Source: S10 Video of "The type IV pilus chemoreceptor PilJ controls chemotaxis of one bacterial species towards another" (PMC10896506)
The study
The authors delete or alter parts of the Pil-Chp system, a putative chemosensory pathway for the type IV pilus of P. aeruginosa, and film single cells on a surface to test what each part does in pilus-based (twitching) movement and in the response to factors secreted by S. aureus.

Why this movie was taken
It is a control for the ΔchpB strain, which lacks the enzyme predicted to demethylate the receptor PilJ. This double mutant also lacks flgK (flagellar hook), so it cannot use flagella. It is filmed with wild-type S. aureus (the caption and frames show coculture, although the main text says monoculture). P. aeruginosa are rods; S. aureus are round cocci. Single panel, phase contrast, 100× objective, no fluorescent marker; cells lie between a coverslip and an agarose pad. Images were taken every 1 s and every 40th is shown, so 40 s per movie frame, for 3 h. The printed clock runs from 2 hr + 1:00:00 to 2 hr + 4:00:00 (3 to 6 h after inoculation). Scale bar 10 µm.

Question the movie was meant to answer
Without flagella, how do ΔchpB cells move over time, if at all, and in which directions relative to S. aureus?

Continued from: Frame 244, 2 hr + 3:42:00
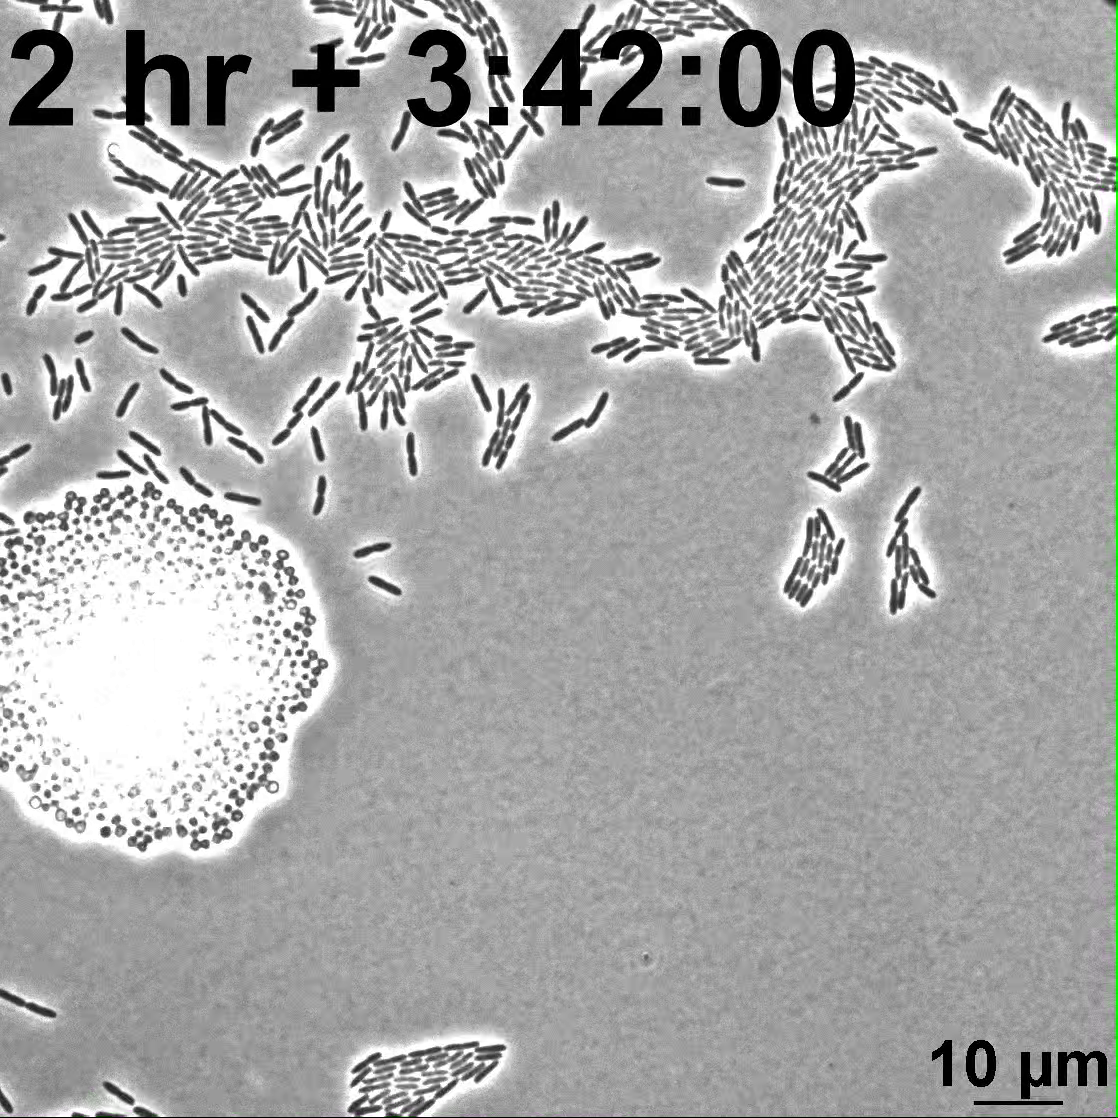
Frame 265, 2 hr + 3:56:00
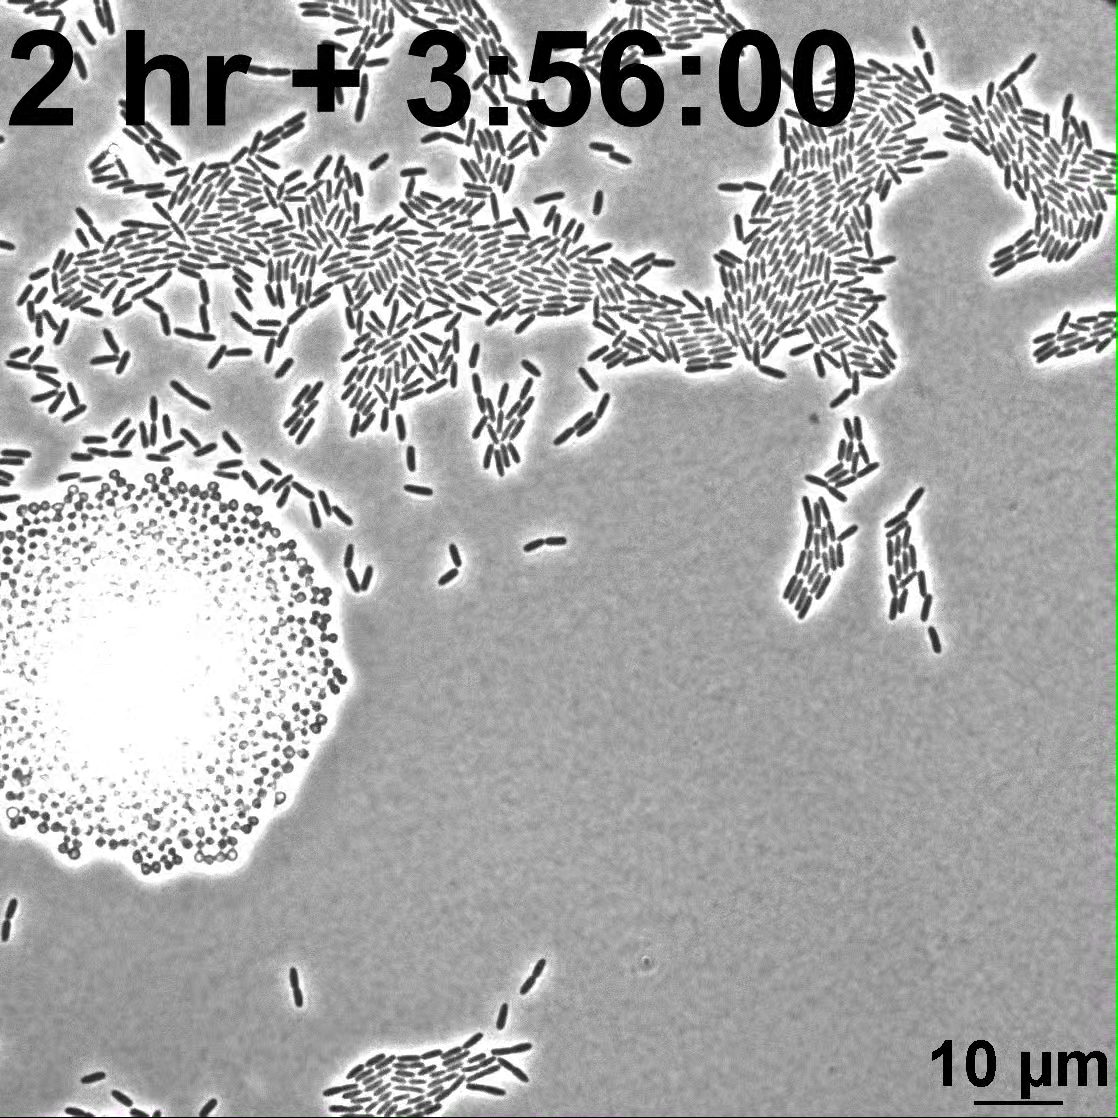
Flagellum-less ΔchpB rods now accumulate along the side of the S. aureus cluster facing their colony. Fewer than ten rods near that rim become a loose belt of roughly 25 by 3:56:00, building gradually while rods in the ground behind thin out. Fourteen minutes is too short for division alone to do this, and the cocci advance only about 2 µm, so net pilus-driven movement toward the cluster is likely. My picture of rods visiting without staying now looks too strong, at least for the group.

Accumulation does not prove steering: rods wandering from a nearby colony could also be slowed or held at the rim. The belt includes rods lying along the rim and pointing at it, but none visibly enters. Elsewhere, one single beside the cluster moves about 5 µm outward and later appears as a V, probably dividing. The packet beyond the cocci sheds two rods sideways or away after 3:53:20, and an outlying packet also sheds one outward. Movement thus remains mixed, while the main colony fills its gaps.

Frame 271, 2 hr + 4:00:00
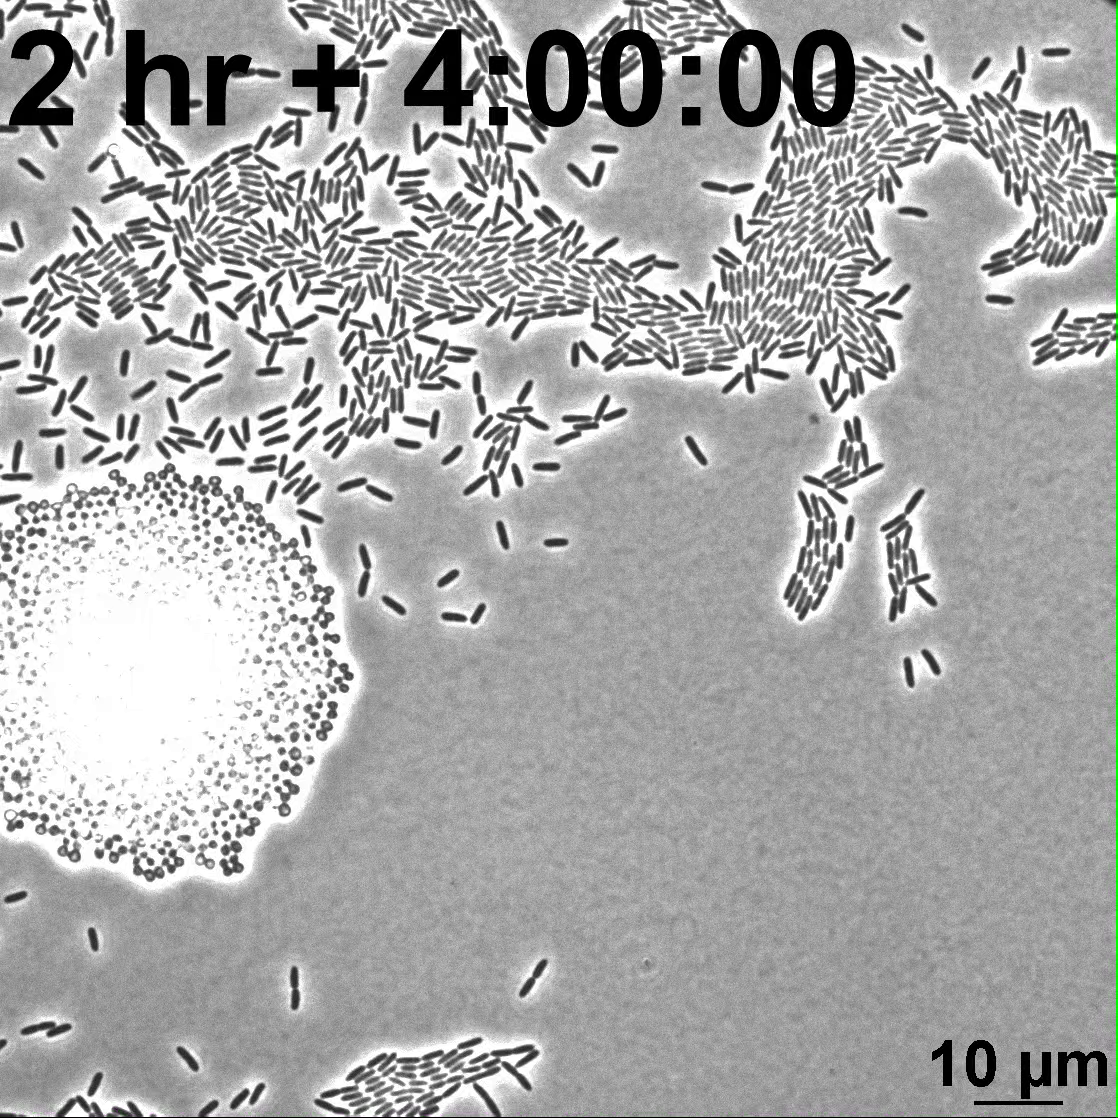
The flagellum-less ΔchpB colony now loosens from raft into crowd, and single rods fill the ground between it and S. aureus. The colony's lower lobe spreads toward the cocci and meets the rim belt by about 3:58:40. Rods separate and turn to many angles, too fast for growth in 4 min, so individual type IV pilus pulling probably dominates.

The belt persists but changes its members, which fits frequent approach and turnover better than permanent attachment. A brief dimmer exposure at 3:56:40 shows the cluster interior packed with cocci and no visible rods, supporting contact without invasion.

Rods also detach on the colony's other sides, and one stands alone several micrometres from its nearest packet by 3:58:00. Beside the cluster, some V-shaped pairs come apart into singles, probably finishing division and then pulling away, while other pairs are still joined at the end.

Without flagella, then, ΔchpB cells still move, first mainly as packets and later increasingly alone. Late accumulation near S. aureus is compatible with attraction, but this outward spread in several directions leaves steering unproven.

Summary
P. aeruginosa ΔchpB ΔflgK cannot build working flagella, so its self-propelled surface movement most likely comes from type IV pili that extend, attach and retract. At 1:00:00, about two dozen rods form one raft roughly 60 µm from S. aureus. They first swap neighbours locally. By 1:32:40 a group streams out, and by 1:55:20 packets have moved in opposite directions. From about 2:00 to 2:47, groups repeatedly join and split, often within one or two 40 s intervals, between long pauses. Growth keeps adding cells and pressure, but does not readily explain gaps opening and detached packets crossing bare surface; in a companion film, a growing ΔpilK ΔflgK microcolony stays one compact raft for about 3 h.

After 2:47:20 lasting single rods appear. Three rods reach the cocci by 2:54:00, and a packet covers nearly 30 µm to touch the rim by about 3:01 before passing on. Through about 3:42, rods visit the rim, turn over and sometimes retreat. A belt of about 25 rods forms there by 3:56:00, and the colony spreads to meet it by about 3:58:40. S. aureus meanwhile grows into a cluster about 45 µm tall, with no visible invasion.

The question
The movie answers the question partly. It answers movement clearly: without flagella, ΔchpB cells still move, first mainly as packets (1:32:40, 1:55:20, 2:18:00) and later also as single cells (from about 2:53), in bursts separated by pauses. In other work, cells lacking both PilJ and FlgK do not move at all (PMC12632253), so losing ChpB is far milder than losing the receptor.

Direction is mixed. Early packets pass obliquely or travel away, and one beyond the cocci stalls. Some rods and one packet approach directly from 2:53 to 3:01, and by 4:00:00 rods are concentrated on the side of S. aureus facing their colony, so net movement toward it is likely late on. Outward spread elsewhere, retreats and the colony's nearness leave steering unproven. One field, without tracks or a matching flagellum-less film lacking S. aureus, cannot separate attraction from spreading and retention.

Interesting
1. The colony loosens unevenly. At 4:00:00 the part near S. aureus is a crowd of single rods, while the far arms remain mostly aligned rafts. A companion ΔchpB film without S. aureus (flagella intact) also sheds packets, but has only one or two lone rods at 5 h after inoculation, against about ten here at the same age. Wild-type cells likewise go from collective to single-cell movement on sensing S. aureus (PMC6910820), so secreted factors may weaken cohesion even if steering is poor. This compares one film each, and local crowding or surface differences could do the same. Test: score single cells against distance from a filtered supernatant source, with a medium control.

2. Division may release explorers. Some kinked singles become V-shaped pairs, then separate rods (3:40:40, 4:00:00). I am moderately confident of the sequence, less so that daughters then pull apart actively. Test: track lineages at 1 s intervals, with and without pilA.

3. S. aureus keeps expanding despite contact, with no obvious lysis at the rim. This may simply be early: wild-type invasion of S. aureus colonies was scored at about 7 h (PMC11389416), and this film ends at 6 h. Phase contrast cannot exclude injury, and the bright interior is mostly unreadable. Test: add a viability dye and film longer.

